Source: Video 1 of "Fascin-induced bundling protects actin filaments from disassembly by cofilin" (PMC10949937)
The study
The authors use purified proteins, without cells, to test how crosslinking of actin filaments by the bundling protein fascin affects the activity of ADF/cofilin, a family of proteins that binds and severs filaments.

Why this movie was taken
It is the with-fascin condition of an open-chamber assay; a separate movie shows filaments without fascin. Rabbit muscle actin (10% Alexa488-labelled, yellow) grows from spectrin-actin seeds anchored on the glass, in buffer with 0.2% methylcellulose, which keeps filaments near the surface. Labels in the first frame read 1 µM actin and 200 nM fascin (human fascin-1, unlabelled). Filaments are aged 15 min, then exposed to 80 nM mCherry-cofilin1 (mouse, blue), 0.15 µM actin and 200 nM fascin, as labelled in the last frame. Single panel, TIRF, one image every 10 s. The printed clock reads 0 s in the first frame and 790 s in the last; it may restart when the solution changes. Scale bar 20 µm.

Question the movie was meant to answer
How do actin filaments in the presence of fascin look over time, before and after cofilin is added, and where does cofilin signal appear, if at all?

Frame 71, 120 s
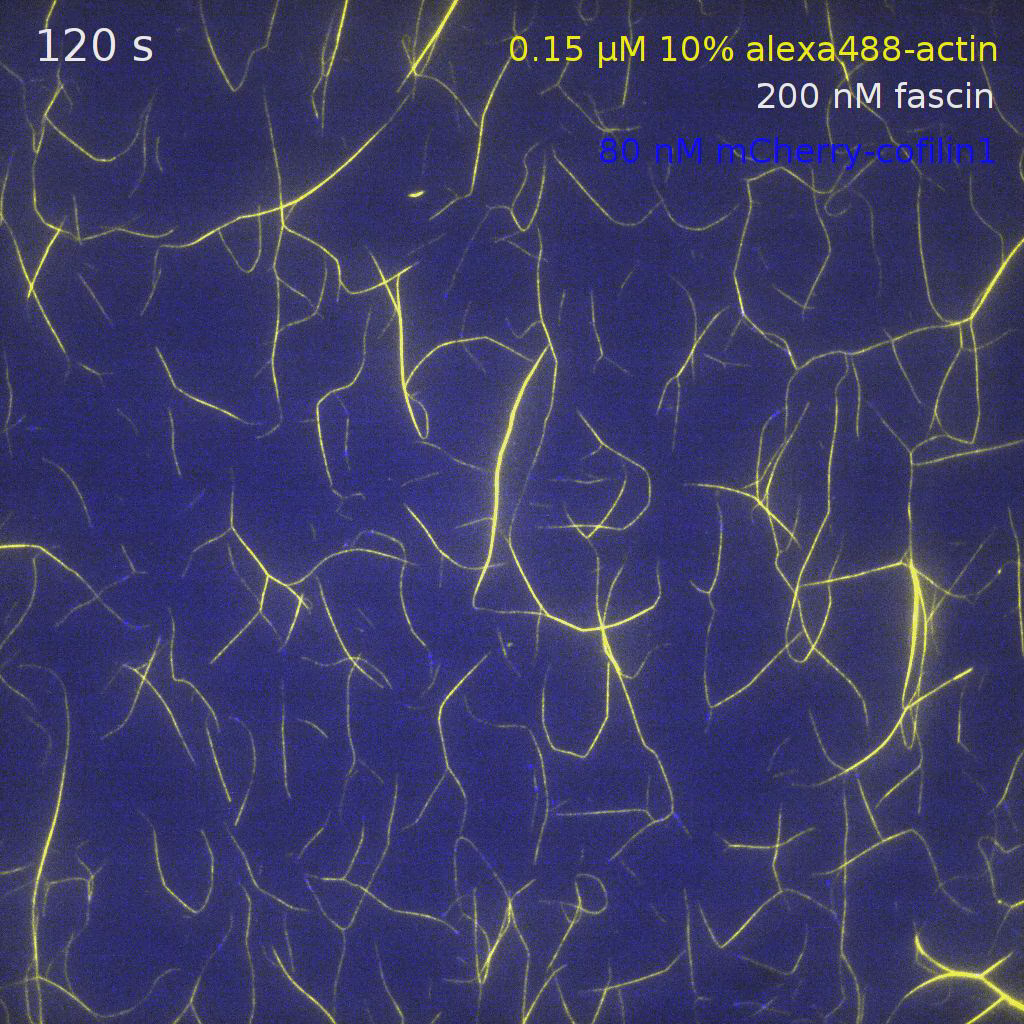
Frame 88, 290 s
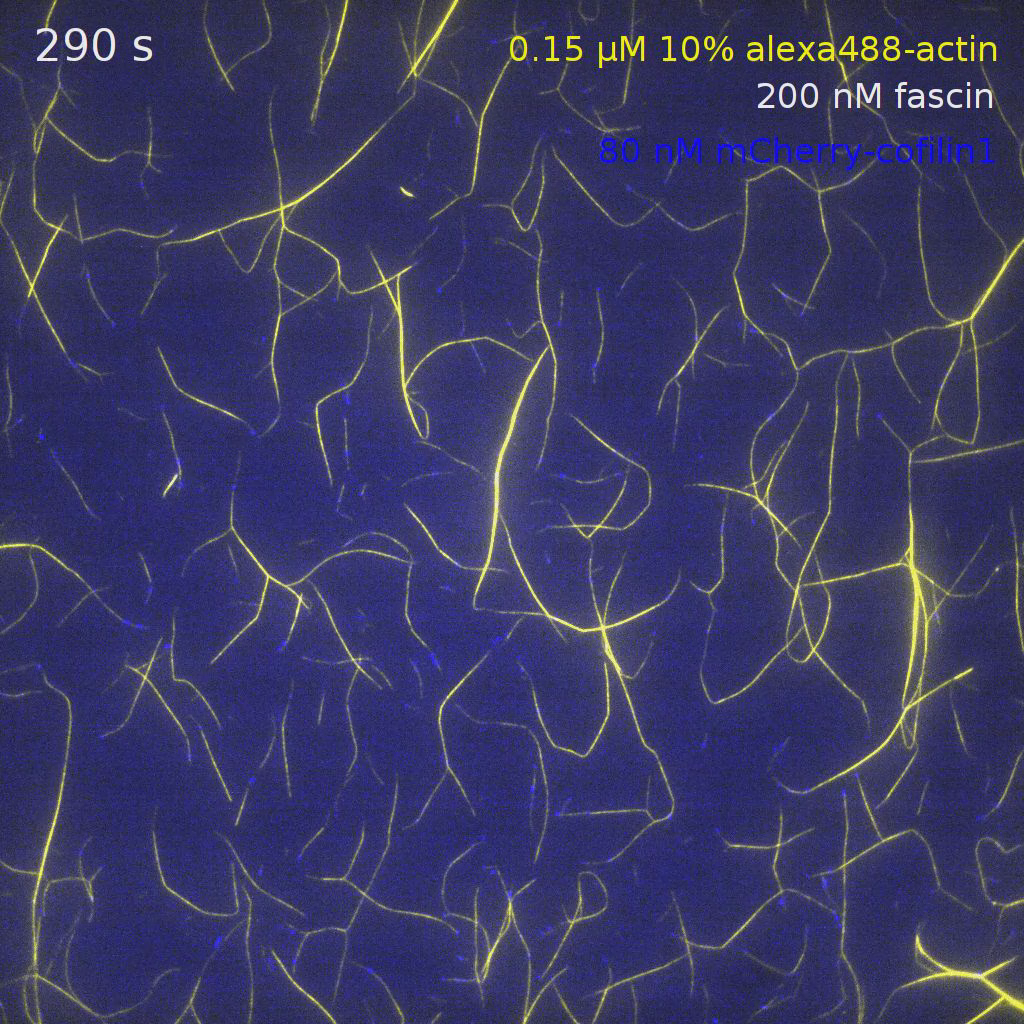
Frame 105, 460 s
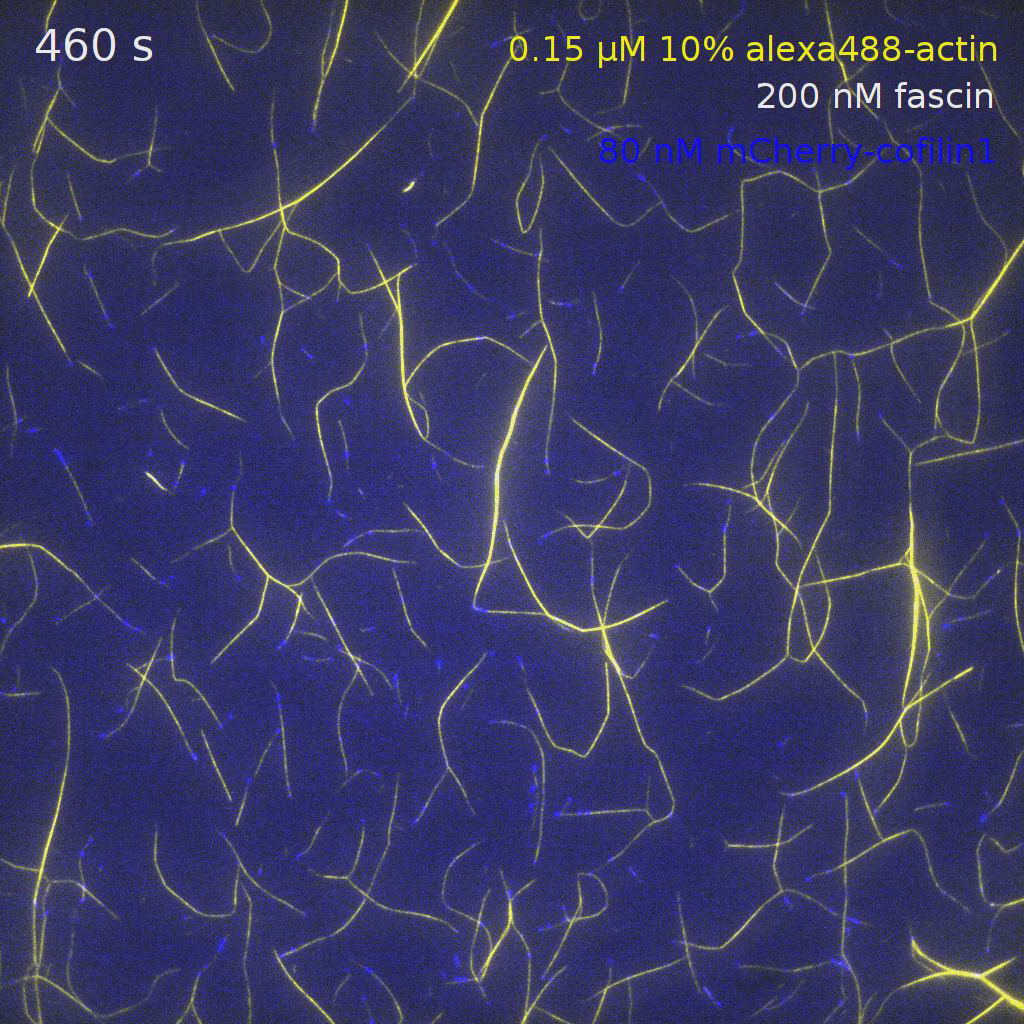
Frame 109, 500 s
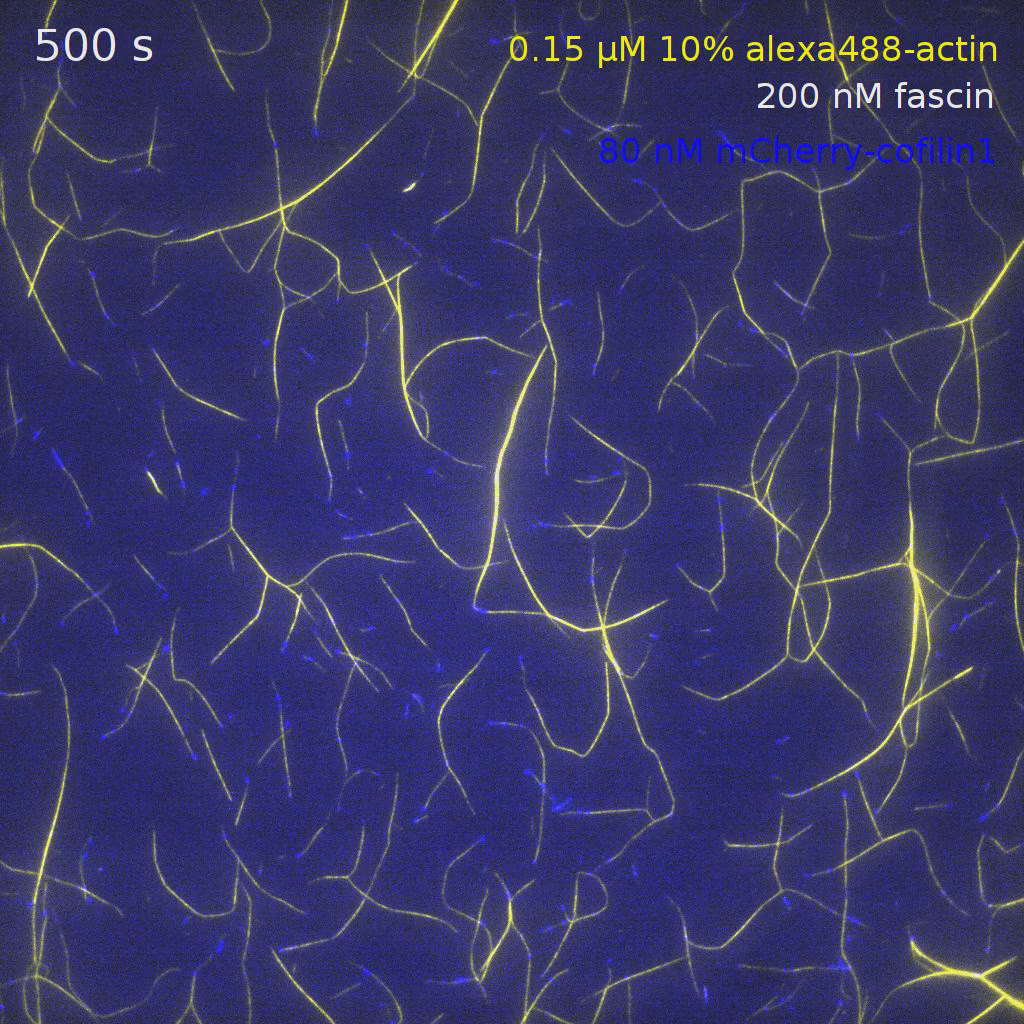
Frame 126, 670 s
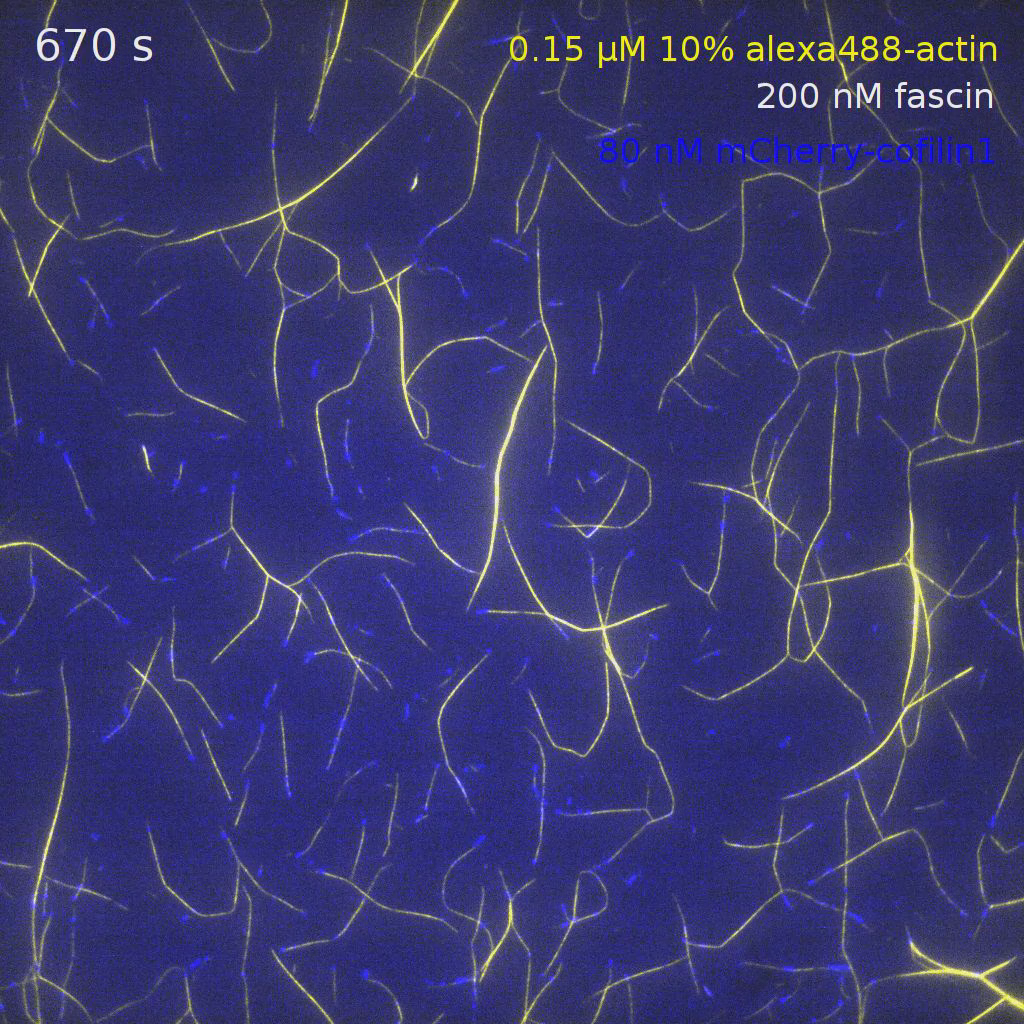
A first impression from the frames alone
A thin strand carries cofilin for over 650 s without its decorated part being lost. Cofilin is visible on the descending part by about 120 s and is still there at 790 s. The strand's left arm is lost by about 420 s, but the decorated stretch remains. Domain boundaries are known to be severing sites, so a thin strand with patches might be expected to break up within this time. It may be a two- or three-filament bundle in which neighbours bridge cuts, or its domains may have merged so few boundaries remain. Survival may therefore need only very few crosslinked filaments.

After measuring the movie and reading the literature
Broken cofilin-coated pieces stick to other strands
The cofilin that seemed to sit safely on one long-lived actin strand was first on a separate thin filament beside it, which broke after about eight minutes; a piece carrying cofilin then joined the strand, and five other sites in the same movie show cofilin arriving in the same sudden way.

What could not be tested comes first: nothing in these movies separates fascin from methylcellulose as the glue, filament numbers are not calibrated, and docking was measured in one movie only.

The first reader saw a thin curved strand that seemed to carry cofilin for over 650 s without losing the decorated part, and suggested protection by two or three crosslinked filaments. Separating the colours shows two objects side by side. One is the strand. The other is a faint filament that bows away and returns; cross-profiles resolve both. Its intensity, 93, is like the dimmest filaments in the field, and the strand has 155. The spots seen from 100-120 s are on the faint one. At rows 805-830 the strand has no clear cofilin until 520 s, though a faint signal near y 785-790 from 450 s cannot be assigned.

The faint filament breaks at 480-510 s. Its upper stub swings beside the strand to the end; its lower piece merges with the strand at 520-530 s. Strand actin goes from 160 to 229, side signal from 68 to 30, and blue from -11 to +39; actin in rows above and below stays flat. The strand is whole 260 s later. So the long-decorated object was probably a single filament and it was cut, while the strand was decorated late. A wait of 390 s before cutting is ordinary at the paper's cluster severing rate, measured in another chamber. The intact-neighbour explanation is already in the paper.

The part of interest is docking. Of 36 distinct sites where cofilin on a strand stepped up, six look like landings: the target, four where a mobile decorated piece is seen before it lands (380, 620, 660, 700 s), and one sudden arrival (600 s). At 660 s the patch jumps by up to 25 px between frames, then stays within about 3 px with similar total blue. Against this, 30 sites did not look like landings, one piece met a strand and left (420 s), and the five sites other than the target show little or no actin gain. The sites were the screen's largest hits, judged by eye, so 6 of 36 is not a frequency.

I found no landing of decorated pieces in the source passages and figures opened. The nearest opened paper, PMC13322139, notes that cut bundle fragments can come together; what remains new is following cofilin-carrying pieces onto other strands. Since cofilin displaces fascin, fascin on bare stretches, crowding, or contacts between decorated filaments could hold them. Repeating the assay without methylcellulose, and without fascin, would decide.

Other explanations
1. First reader's: a 2-3 filament bundle carries cofilin for over 650 s and neighbours bridge cuts. FOR: strand brightness fits about two filaments and it stays whole. AGAINST: no clear cofilin on it at rows 805-830 before 520 s; the early-decorated filament broke. 0.04 as stated.
2. Merged domains leave few boundaries. FOR: blue on the stub looks more continuous late. AGAINST: the filament broke. The paper's severing rate of about 2 x 10^-3 per s (Fig. S10) leaves about 45% of single clusters unsevered at 390 s, so the delay needs no special cause (different chamber, no methylcellulose). 0.05.
3. New cofilin binding at 520 s. AGAINST: actin rises in the same rows as the side piece vanishes; at other sites whole patches appear between two frames and, where tracked, keep their summed blue. 0.05 for the target. At many other step sites gradual new binding is the likelier reading by eye.
4. Overlap without attachment. FOR: diffraction-limited; one piece met a strand and left. AGAINST: after landing, patches hold place for 80-260 s, having moved by many pixels per frame. 0.08.
5. Codec, focus or drift artefact. AGAINST: control-row actin flat, no drift. 0.02.

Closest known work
Nearest opened: PMC13322139, fascin/espin bundles with Mical plus cofilin; a video legend says disassembled bundle fragments came together into short thick bundles, and Methods mention potential reassociation of severed fragments. Same: cut pieces rejoin. Left as new here: individual cofilin-decorated pieces followed in two colours as they land on other actin strands, without Mical, carrying their cofilin.
PMC10949937 (source; opened): same movie; bundle protection and departure of severed segments reported; landing not found.
PMC9068697 (opened): cofilin and fascin sites clash; cofilactin filaments form bundles in filopodia with possible self-association. Gives a possible holding mechanism, no landing event.
Breitsprecher 2011: not opened.

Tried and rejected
Tests the docking claim needs but which could not be run: fascin without methylcellulose or the reverse, a calibrated single-filament actin standard, faster imaging, and the same assay repeated; none is in the movies. Docking onto other filaments in V2 was not measured.
Screen: 40 actin-up/cofilin-up, 165 cofilin-up/actin-flat, 9 cofilin-up/actin-down, 504 actin-up without cofilin. The last class shows that strand movement dominates actin steps, so counts are not rates. My first submission saw 2 dockings of 17; I then viewed the 20 largest of the 165 flat-actin sites (one repeats the 620 s event), giving 6 of 36; 145 remain unviewed. The known target was the largest hit in its class. Whole-field survival by filament number was not attempted (strands move and overlap). V3 viewed only. V2: median actin object length 33 to 11 px and 497 cofilin objects at 570 s, so short decorated pieces last without preformed bundles; individual pieces were not tracked there.

